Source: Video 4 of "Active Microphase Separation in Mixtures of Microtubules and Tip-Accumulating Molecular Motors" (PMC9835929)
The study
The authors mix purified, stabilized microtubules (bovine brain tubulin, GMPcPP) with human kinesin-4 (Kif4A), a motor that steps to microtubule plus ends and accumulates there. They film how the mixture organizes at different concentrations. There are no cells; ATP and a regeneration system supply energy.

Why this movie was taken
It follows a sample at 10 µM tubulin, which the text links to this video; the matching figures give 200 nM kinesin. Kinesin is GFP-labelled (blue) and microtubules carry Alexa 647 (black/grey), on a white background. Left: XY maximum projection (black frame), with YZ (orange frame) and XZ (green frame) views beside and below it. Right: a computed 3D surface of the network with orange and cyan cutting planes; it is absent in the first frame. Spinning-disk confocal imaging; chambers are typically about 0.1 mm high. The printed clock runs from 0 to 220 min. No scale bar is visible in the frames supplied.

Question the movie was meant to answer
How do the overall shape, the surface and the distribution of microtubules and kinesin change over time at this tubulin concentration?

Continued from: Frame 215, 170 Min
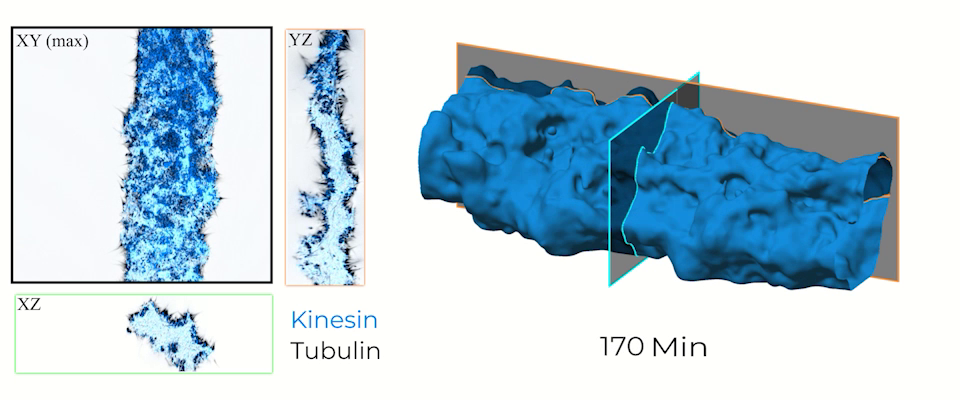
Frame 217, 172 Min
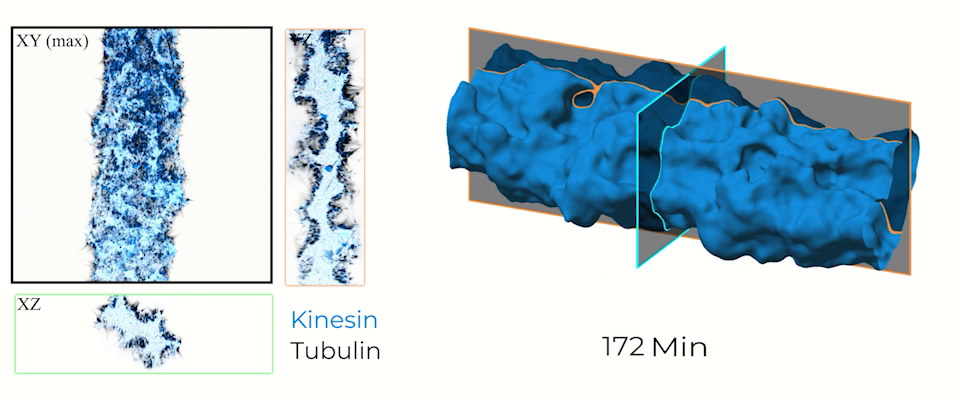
The composite probably changed little in these two minutes: the same stretch has been repositioned sideways and in depth. The edge outline and the broad pit still match, the width is essentially unchanged, and the body jumps without deforming accordingly.

The new lengthwise cut passes nearer the middle and is a better test of the architecture. Kinesin fills a continuous interior flanked on both sides by tubulin-rich, tufted rims, supporting motor-rich material enclosed by outward-splayed microtubules. The mottling at the strip's narrow end disappears, so it did come largely from off-centre cutting, but the deep scallops remain and indentation is real. One surface pocket has a narrow neck and appears almost closed in this section, consistent with infolding. A few compact kinesin-rich clumps lie within the strip, probably revealed rather than newly assembled.

The pit looks broader, but the cross-section's undercut notch now reads as a shallower shoulder. With the view changed, neither establishes fresh folding or relaxation.

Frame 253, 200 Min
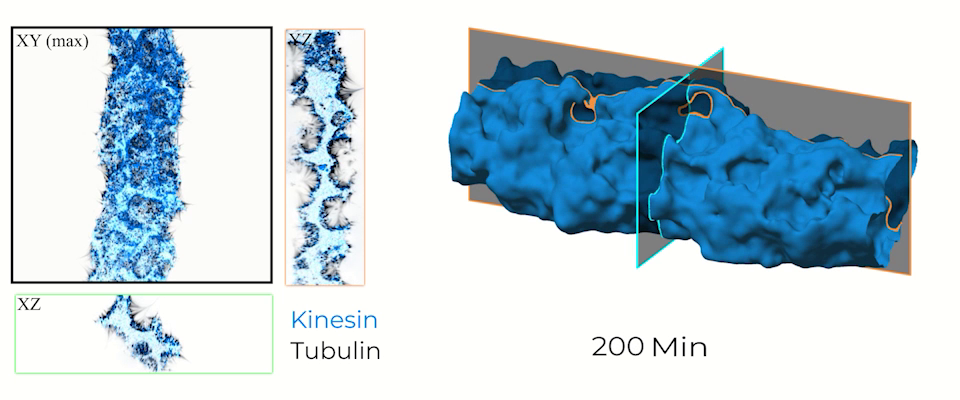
The composite is now folding into thin kinesin-rich walls around microtubule-filled pockets, with little further contraction. Over 28 minutes it narrows by only about 10%, unevenly along its length. In the lengthwise section, scallops on both sides deepen into rounded pockets, so the kinesin interior becomes a winding strip; it thins markedly beside the pockets but only slightly on average. Tubulin lines these walls and fine filaments point into the pockets. This supports the sorting I proposed at 170 min: if Kif4A clusters plus ends in the wall, minus ends can splay from both faces, although polarity remains unresolved.

The changes build gradually within a trackable stretch. The cross-section's notch becomes undercut again by 181 min and persists, while an internal, tubulin-rich pocket becomes distinctly encircled by kinesin. Round, kinesin-bordered pockets also appear in the projection. The narrow-necked surface pocket looks sealed at 175 min, open at 181, sealed again from about 184 to 197 and open at 200; its neck probably moves in and out of the cutting plane, so true closure is not shown. A second pocket enlarges there by 200 min. The strip's newly mottled end may be cut off-centre.

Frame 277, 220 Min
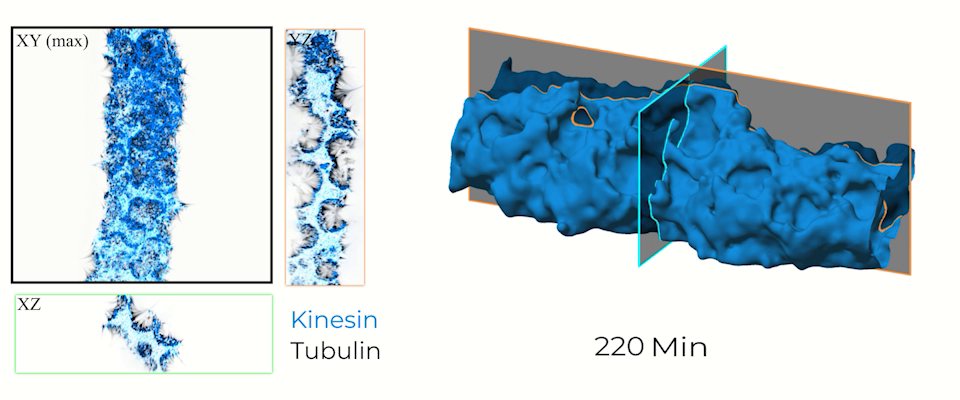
The composite is now refining a foam-like arrangement of thin kinesin walls around microtubule-filled pockets, while overall contraction has nearly stopped. Its width changes by at most a few percent in 20 minutes. In the lengthwise section the kinesin strip becomes more sharply winding, as rounded pockets facing alternate sides deepen between narrow walls. Filaments fan into the pockets from both wall faces, as expected if Kif4A keeps plus ends clustered in the wall. Kinesin-bordered compartments also become clearer in the projection, so motor sorting is probably continuing at a local scale after bulk contraction has run down.

The tubulin-rich pocket in the cross-section stays encircled by kinesin, so it is a stable feature. Closure of the surface pockets is not: one switches between sealed and open outlines, while the other loses its separate outline by 216 min, probably by joining the outside. The existing surface pits persist with modest reshaping, suggesting slow rearrangement, though not a proven steady state. Filament polarity remains unresolved.

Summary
Clustered Kif4A probably powers this ATP-driven material by gripping microtubules and drawing their plus ends together. At 0 min the microtubules formed a thin, mostly disordered mesh with a weak lean in one direction and a few kinesin-rich spots. Contraction as a connected network, perpendicular to that lean, was under way within the first minute at about 2% per minute. It eased to about 1.4% by 30-45 min and rose to 2.4-3% by 80-105 min. By 31 min the filaments had aligned across the contraction axis, free edges were exposed by 60-89 min, and a compact slab had formed by 106 min, when landmarks across the filaments were at about one-seventh of their original spacing. Motor and filament stayed mostly intermixed as the slab narrowed and thickened.

Tubulin-rich tufts appeared on the surface from about 120 min and fringed most of it by 137 min, probably microtubules splaying outward. By 159 min they nearly enclosed a kinesin-bright interior, the surface roughened, and the slab's width had gone from about half the field at 117 min to a little over a third. Narrowing then became slight while indentations deepened. By 200-220 min thin, winding kinesin walls bordered pockets into which filaments pointed. Plus ends held in the walls would explain this, but polarity was not resolved.

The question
The movie answers the descriptive question clearly. A sheet-like network becomes an aligned slab (0, 89, 117 min), then a rough body with a tubulin-rich rim around kinesin (159 min), then a folded, foam-like structure of kinesin walls and microtubule-lined pockets (200-220 min). The surface goes from shallow lengthwise relief to bumps and pits, then deep pockets.

It answers only partly how this happens. Filament polarity is unresolved, view and depth shifts interrupt tracking, and surface pockets appear to open and close as the section changes, so sealed compartments are not established. A final steady state and dependence on tubulin concentration cannot be judged from this movie alone.

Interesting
First, the network shortened many-fold across its filaments but only by a few percent along them before the surface began to splay. Stabilized microtubule networks in frog egg extract also contract across the width of a channel, uniformly along its length [PMC4764591]. Tension may be balanced lengthwise by neighbouring material or chamber ends, aligned filaments may resist compression, or the initial lean may set the axis. The anisotropy is well supported; its cause is not. Varying chamber shape, initial alignment or cutting the network free would test it.

Second, most contraction preceded global sorting and roughening, although kinesin-rich aggregates with radiating microtubules already existed at 89 min. The first surface tufts appeared while the slab was still contracting, so the stages overlap. Dense crosslinking may delay filament rotation, or sorting may need time for motors to accumulate. I am fairly confident of the order, less of the mechanism. Varying motor concentration, or depleting ATP after contraction, could show whether folding needs continued motor work.

Third, filaments line both faces of thin kinesin walls, suggesting bilayer-like sheets with plus ends inside. Another movie of this study, of a different sample, is captioned as passing through contraction, monolayer and bilayer formation, which fits. The architecture is clear in sections; its polarity is a guess. Polarity-marked microtubules would test it, and tracer diffusion or photobleaching of dye in the pockets would show whether they are sealed.

